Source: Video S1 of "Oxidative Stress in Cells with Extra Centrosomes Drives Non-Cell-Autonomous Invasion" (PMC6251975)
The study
The authors collect conditioned medium from donor MCF10A.PLK4 cells, in which doxycycline (DOX) transiently induces PLK4 to produce extra centrosomes, and put it on recipient MCF10A cells grown in 3D. They test whether donor cells affect other cells through what they secrete.

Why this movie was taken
It is the control of a pair. The recipient acini received medium from donor cells without DOX, which have a normal centrosome number; the companion movie uses medium from DOX-treated donors. MCF10A is a non-transformed human mammary epithelial line that forms acini (multicellular structures) in a Matrigel and collagen-I gel. Single panel, phase contrast, no fluorescent marker, 10x objective. Filming is of day 4 cultures, one image every 10 min over 44 h (263 frames). No clock or scale bar is visible in the frames checked. The condition was assigned from file order and frame count, not from a label.

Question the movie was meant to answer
How do the shape, outline and position of the acini behave over time in medium from donor cells with normal centrosome number?

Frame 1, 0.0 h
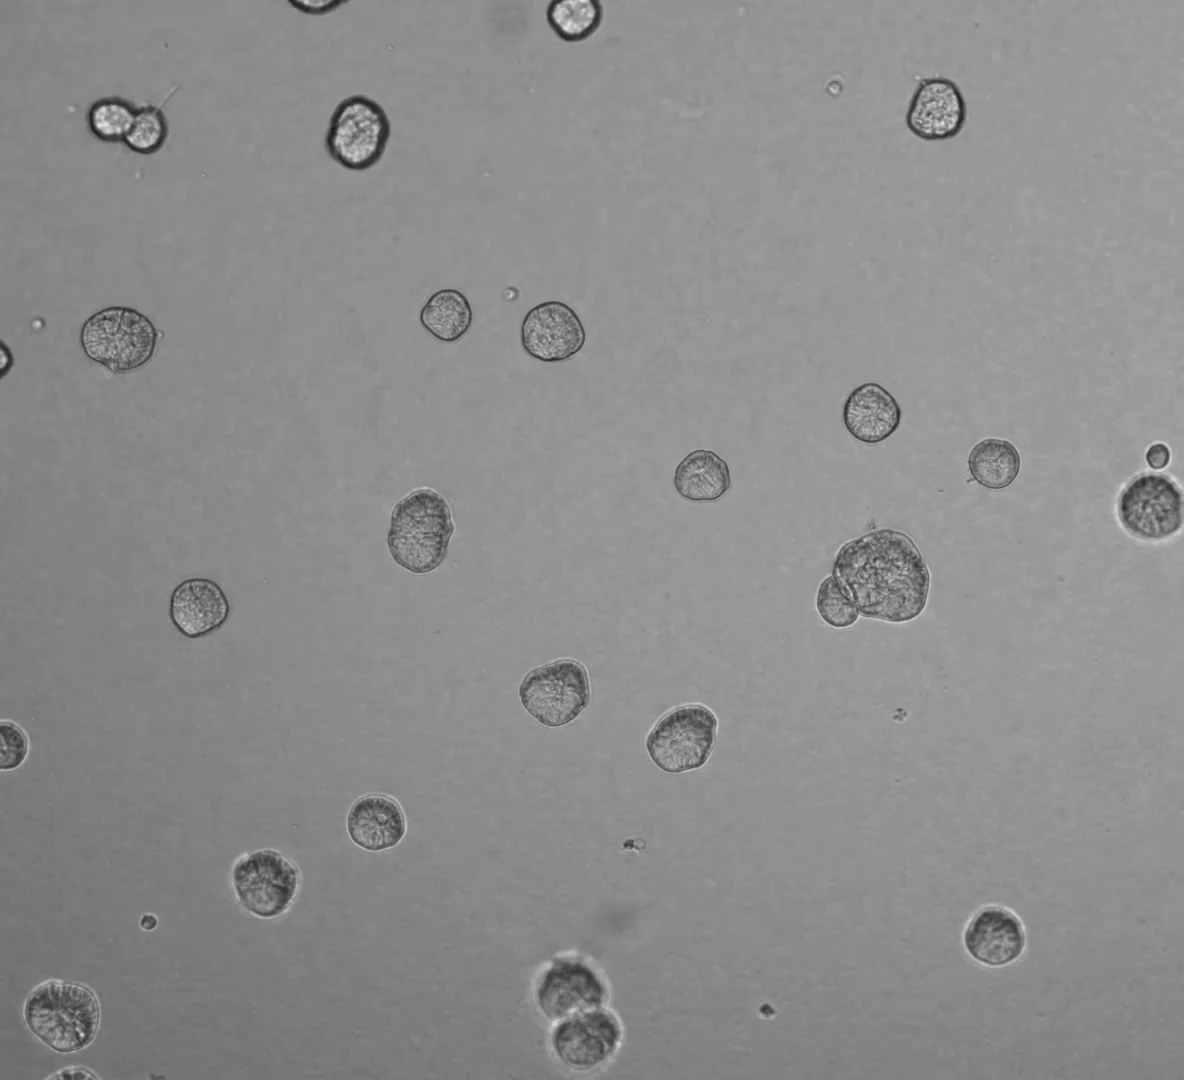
MCF10A cells are non-transformed mammary epithelial cells that, in a Matrigel and collagen-I gel, typically grow from single cells or small groups into rounded acini. In such cultures, E-cadherin junctions hold the cells together, integrins bind the surrounding matrix, and cortical tension and basement membrane keep the surface smooth. Growth comes from division, and a lumen usually clears later than day 4. Invasion would require cells to loosen this boundary and push actin-rich, matrix-degrading protrusions into the collagen. The experiment asks whether secreted factors can trigger that step; here the medium comes from donors with normal centrosome number, so it sets the baseline for whatever ordinary donor secretion does.

At the start, the acini are compact multicellular bodies, mostly round or oval, with faint cell boundaries inside and continuous outer edges. No open lumen can be made out, though phase contrast through a thick cluster could hide a small one. Sizes vary, probably reflecting different founding cell numbers and division histories. A few acini already touch, including a small one pressed against the largest. The surfaces are not perfectly quiet: a thin process extends from one of a touching pair, and a few others carry tiny points, but no multicellular strand enters the gel. Differences in edge contrast mainly reflect depth in the gel.

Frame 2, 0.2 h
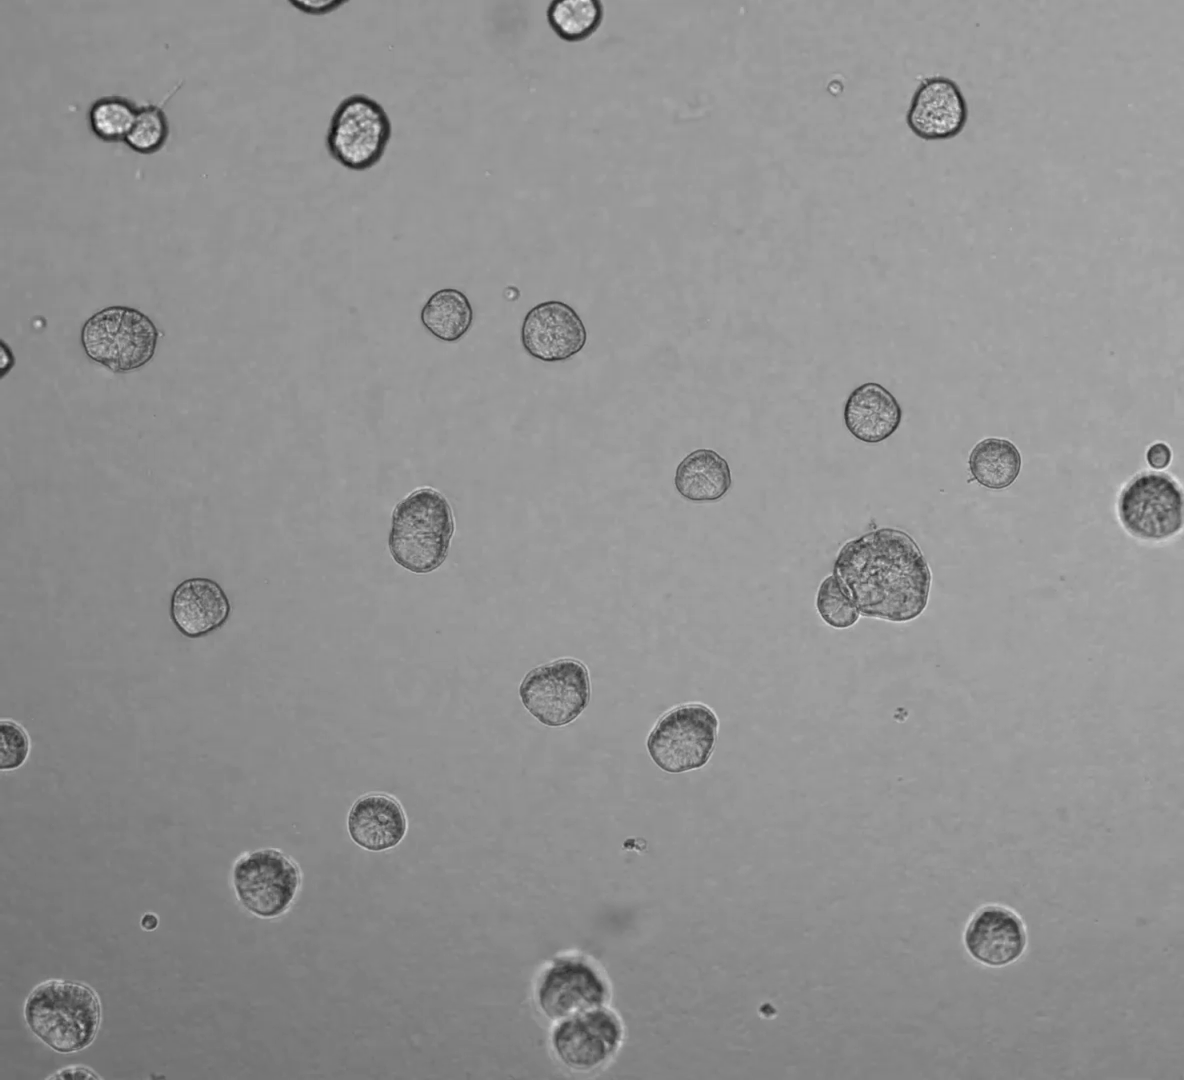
The acini hold their shape over these ten minutes. Each keeps its outline and contacts, the small acinus stays pressed against the largest one, and no strand enters the gel. The slight shift is shared by the whole field, so it is stage or gel drift and not migration.

Within the acini, cell boundaries change only subtly. In one with clear internal borders, the wedge-shaped cell at its edge is still recognisable, so its cells have not exchanged places on a visible scale. In other work, MCF10A acini can rotate as a unit over hours; one interval is too short to confirm or exclude that here.

The thin process on the touching pair also persists with little change. That weakens the idea of a rapidly cycling protrusion, but a slow cell extension or a matrix fibre attached to the surface both remain possible. Growth and division would need longer to show.

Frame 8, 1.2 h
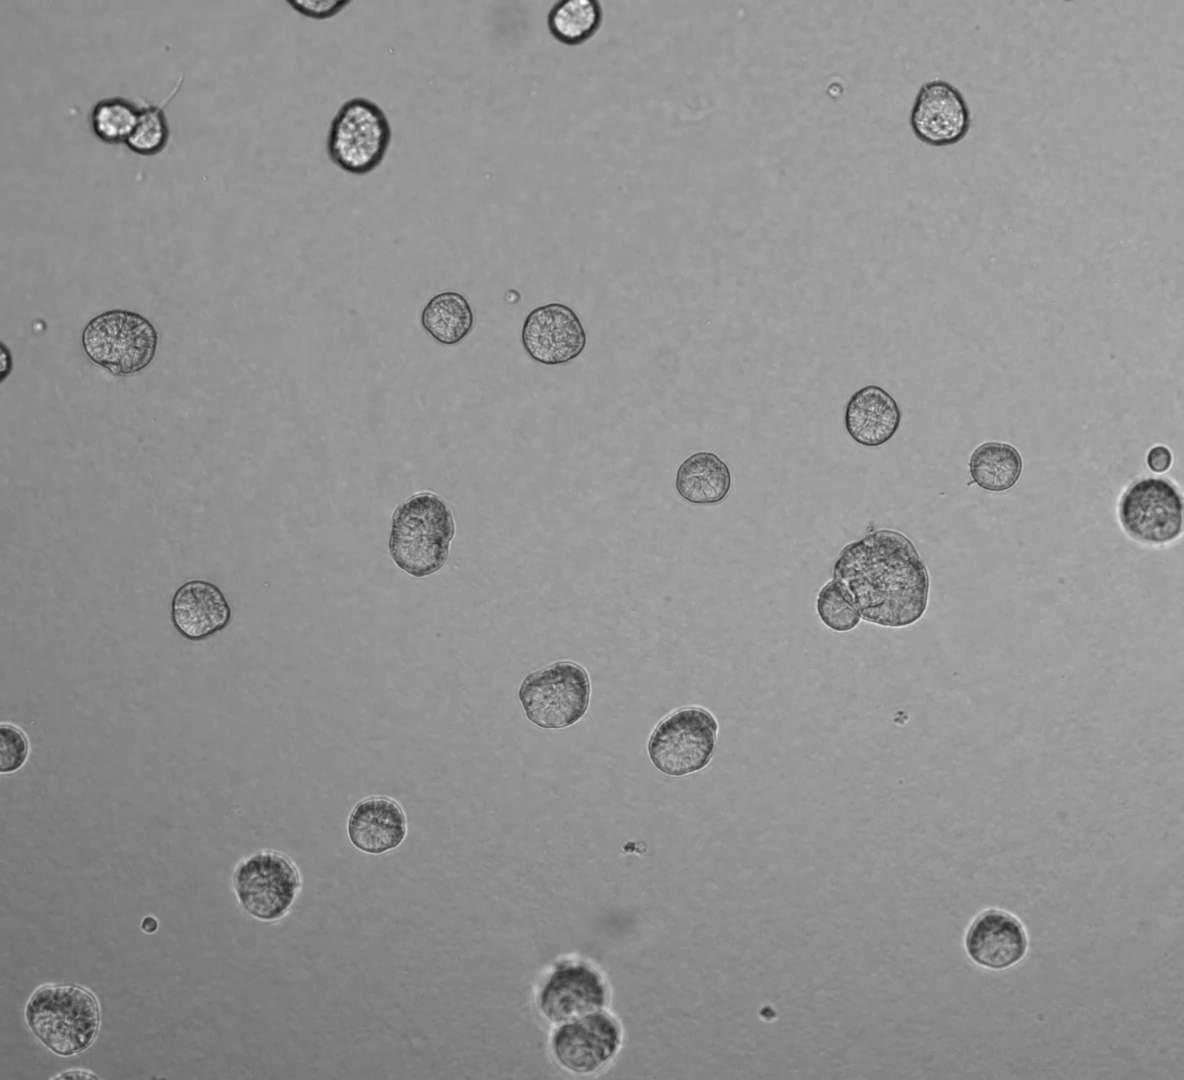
The cells are reworking their acini from within while the tissue boundary holds. Over this hour, internal borders and granular texture shift, most clearly in the largest acinus, and a few outlines change slightly: one small acinus loses a shallow dent and becomes rounder, while another gains a slight shoulder. Cells adjusting their junctions and cortical actomyosin, or moving past one another, would probably produce such changes. Slow turning of a whole acinus could also bring different cells into view, but no internal landmark can be followed well enough to show rotation.

The largest acinus and its small neighbour stay separated by a sharp cleft, so they touch without visibly merging. The thin process on the touching pair lasts the hour and looks slightly longer and more curved, though a focus change could contribute. No cells follow it into the gel, so it is not collective invasion. No division or clear net growth can be identified yet.

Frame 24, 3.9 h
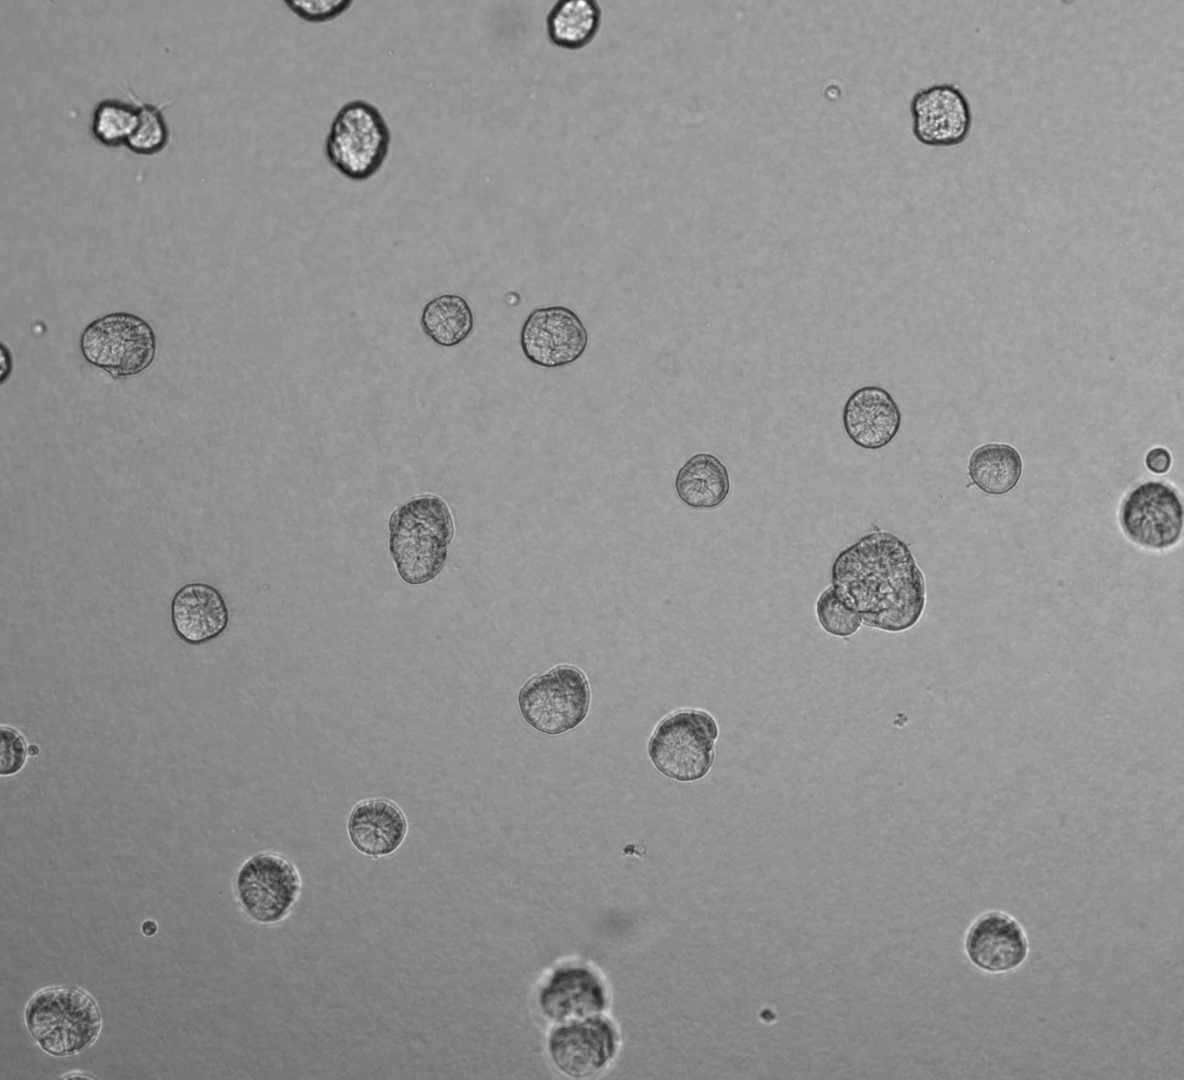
The acini are reshaping as whole tissues while staying in place, so cell movement and tension redistribute mass without opening the boundary. In the largest acinus, a smooth flank gradually becomes a broad lobe set off by a crease from about 2 h, while internal texture keeps changing. Another acinus deepens its shoulder into a notch, and a pointed one becomes squarer. Uneven cortical tension and cells sliding past one another probably drive this; turning of an already lobed acinus could contribute. The lobes are blunt and smooth-edged, unlike an invading strand.

The touching pair replaces one protrusion with others. Its first process shortens and forks by about 3 h, while a second set sprouts beside the pair's dividing cleft and is about as long as the first one was by 3.9 h. That turnover favours cell protrusions over a fixed matrix fibre, though part may have left focus.

Beside an acinus at the field's edge, a small dark round body appears within a single ten-minute interval near 1.8 h, is briefly two-part, and then stays against the surface. Its sudden arrival and compactness fit an extruded or dying cell, or a fragment of one, but it could also have entered the focal plane.

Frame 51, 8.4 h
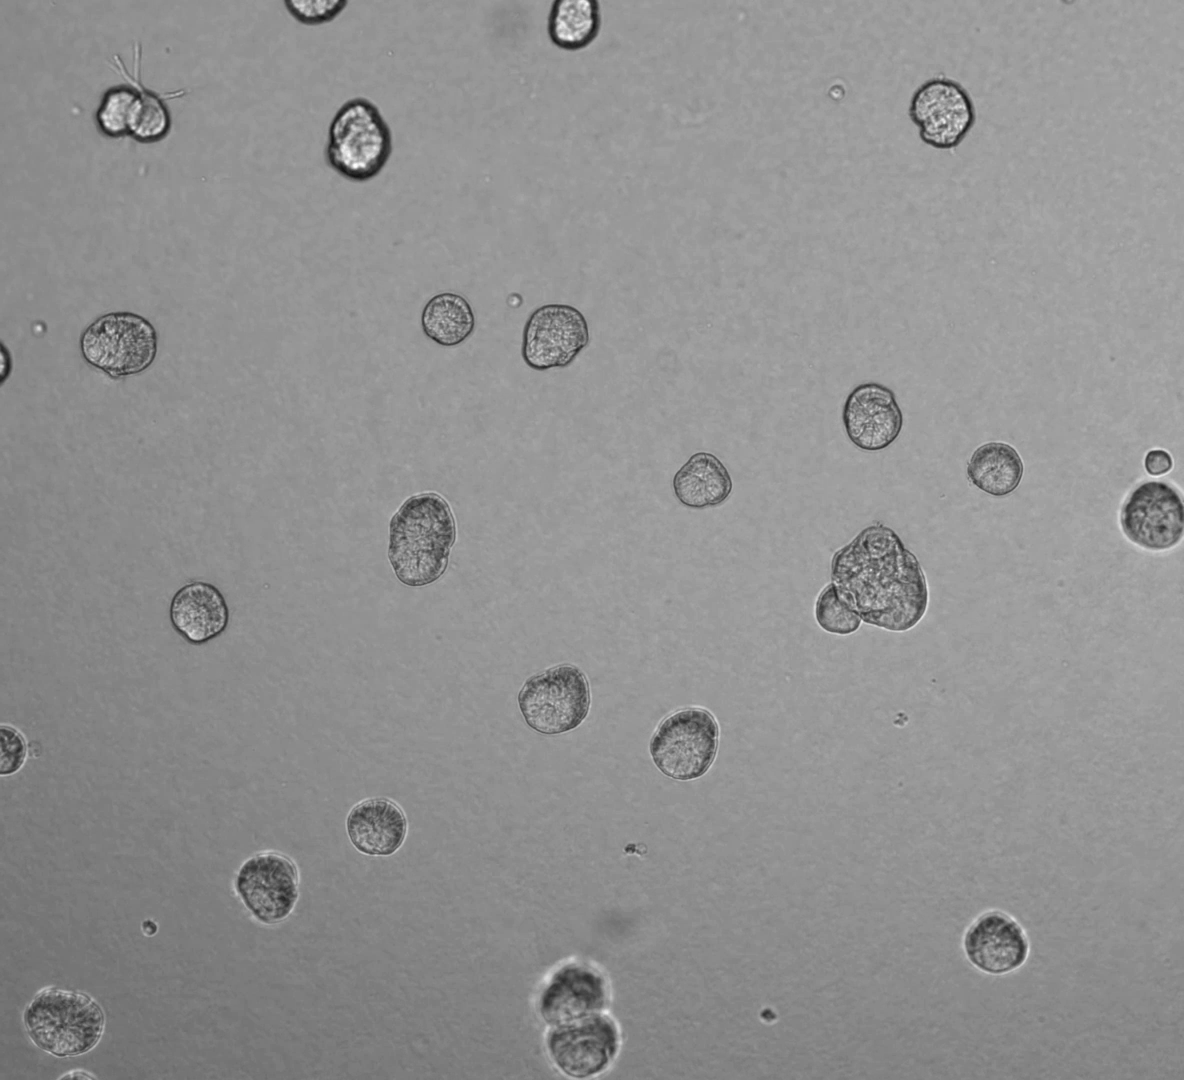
The acini can undo their own folds: lobes and notches are passing states of a cohesive tissue, not early steps of invasion. The deeply notched acinus holds its cleft until about 6 h, then smooths into an oval, and the elongated acinus evens out its side. Meanwhile, others that were round flatten or indent by 8.4 h. Shifting junctional and cortical tension as cells rearrange probably drives this, though turning could hide some notches and reveal others. The acini are also growing: the median outline covers about 7% more area than at 1.2 h.

The touching pair lengthens the processes it put out beside its cleft; they are long and branched by 6 h, and several fan out by 8.4 h. The pair itself has moved about a third of one acinus diameter toward them, relative to its neighbours, so these probably actin-rich protrusions seem to grip and pull on the matrix. In other MCF10A acini, actin spikes pierce the basement membrane, anchor and probe before any invasion (PMC8394122). The cell bodies stay compact behind them, so donors with normal centrosome number do not abolish protrusive activity.

In the largest acinus, a ring-like body becomes clear near its tapered end; a rounded cell, vacuole or small cavity are all possible. The small body beside the edge acinus swells and pales within about an hour from 5 h and then stays as a faint ghost, as a cell losing membrane integrity would.

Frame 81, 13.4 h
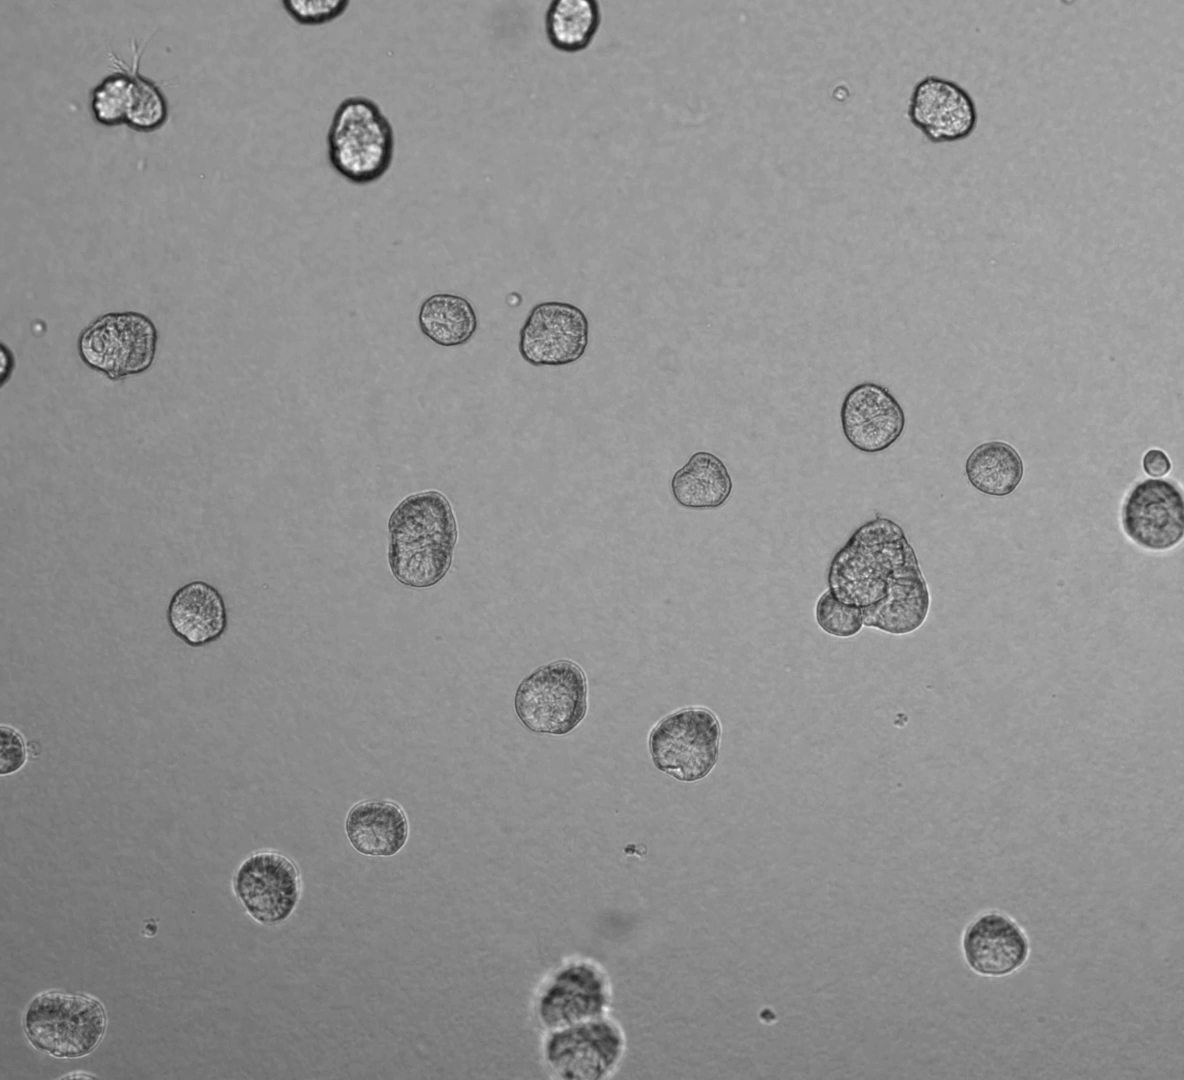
The largest acinus is resolving into two cohesive lobes instead of sending cells into the gel. The ring-like body is no longer distinct by about 9 h, so a stable lumen is unlikely, though turning or a focus change could hide it. A crease then sharpens, and by about 10 h it runs unbroken between an oval lobe and a rounded one, while the small neighbour stays attached. Part of this crease was already visible in the first hours, so two bodies stacked in depth may be sliding apart as much as one is dividing. Tight junctional cohesion within each lobe and contractile tension along their interface probably keep them distinct.

The touching pair is being displaced as a unit: by 13.4 h it lies more than half an acinus diameter from its starting place, toward its long processes, while neighbouring acini move far less. Its sideways process thins out by about 12 h, whereas the fan beside the cleft persists and its shorter branches bunch into a tuft. Processes that adhere to matrix and pull would explain this, without any cell leaving the cluster.

Elsewhere, reversible remodelling continues. The upper-right acinus deepens a notch until about 9.6 h, closes it by about 11 h, then opens a shallower one, while another acinus gains a basal notch. Growth goes on beneath this, the median outline now covering about 14% more area than at 1.2 h; division or cell enlargement could supply it, and no division can be made out.

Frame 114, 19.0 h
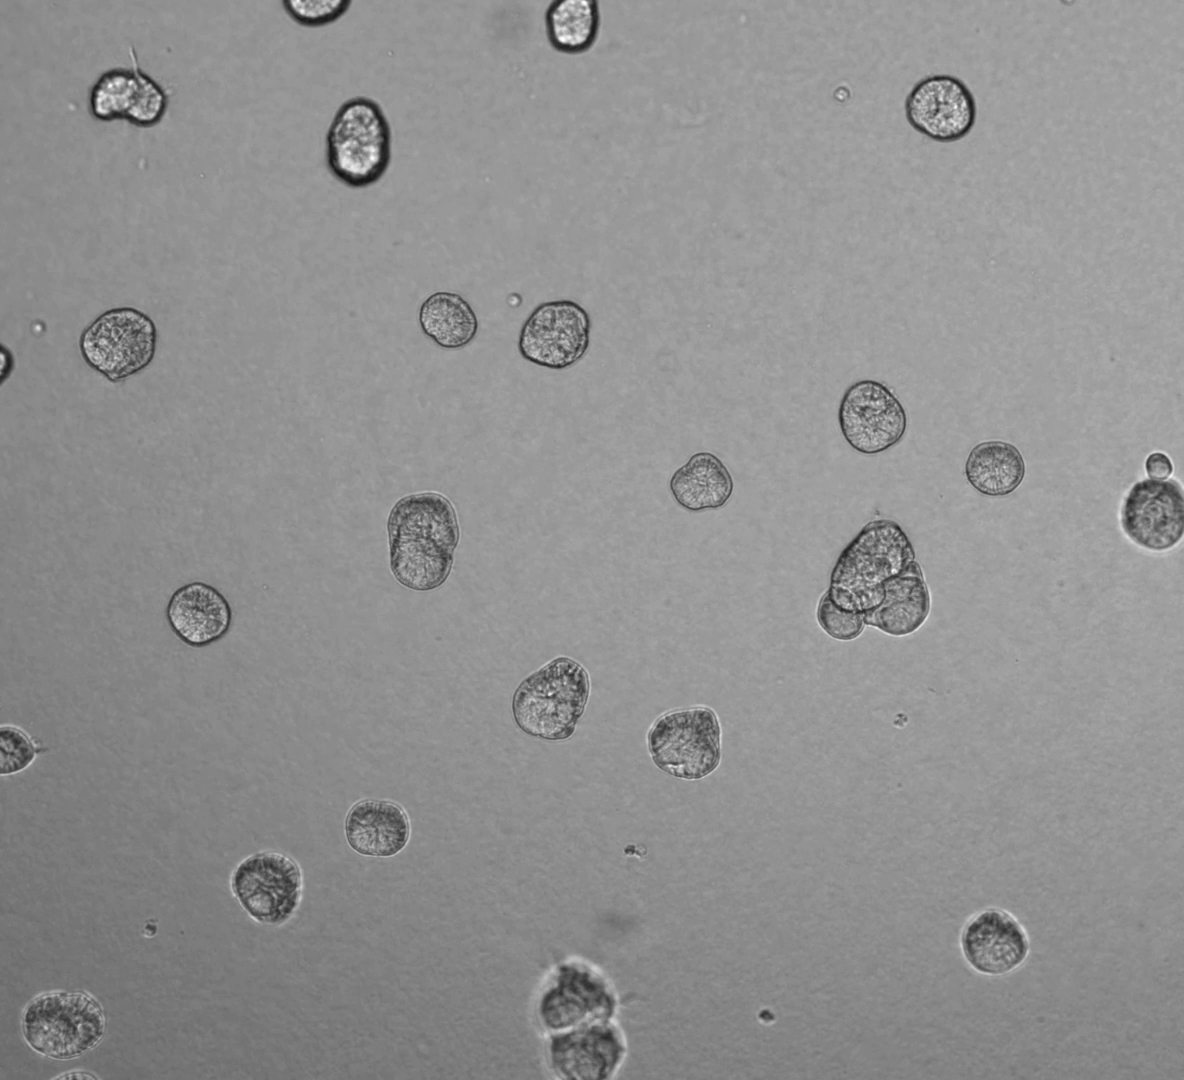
The largest acinus keeps its lobes separate. Its oval lobe has become a smooth, elongated body that overlaps the rounded lobe and small neighbour in projection, so the parts are probably also stacked in depth. A similar crease appears in the long acinus from about 16 h and by 19 h spans much of its width. Tension along an internal boundary may be dividing it into lobes, but one lobe turning over another could look the same.

Other acini still remodel: the one with the basal notch becomes squarer as the notch narrows to a slit, the indented one rounds up by 19 h, and a nearby acinus tapers at one end. At the right edge, a small acinus that had been separate draws up to its larger neighbour and touches it at about 16–19 h. Growth is slowing, with the median outline about 18% larger in area than at 1.2 h.

The touching pair loses most of its tuft but keeps one long process and edges slightly further toward it, consistent with continued pulling. The acinus at the left edge extends a fine process from about 15 h, beside the ghost of the small body, and its own outline is drawn into a cone behind it, as if under tension. The lower-edge pair puts out a short side process from about 17.6 h. No cell leaves any of these acini, so protrusion remains uncoupled from invasion.

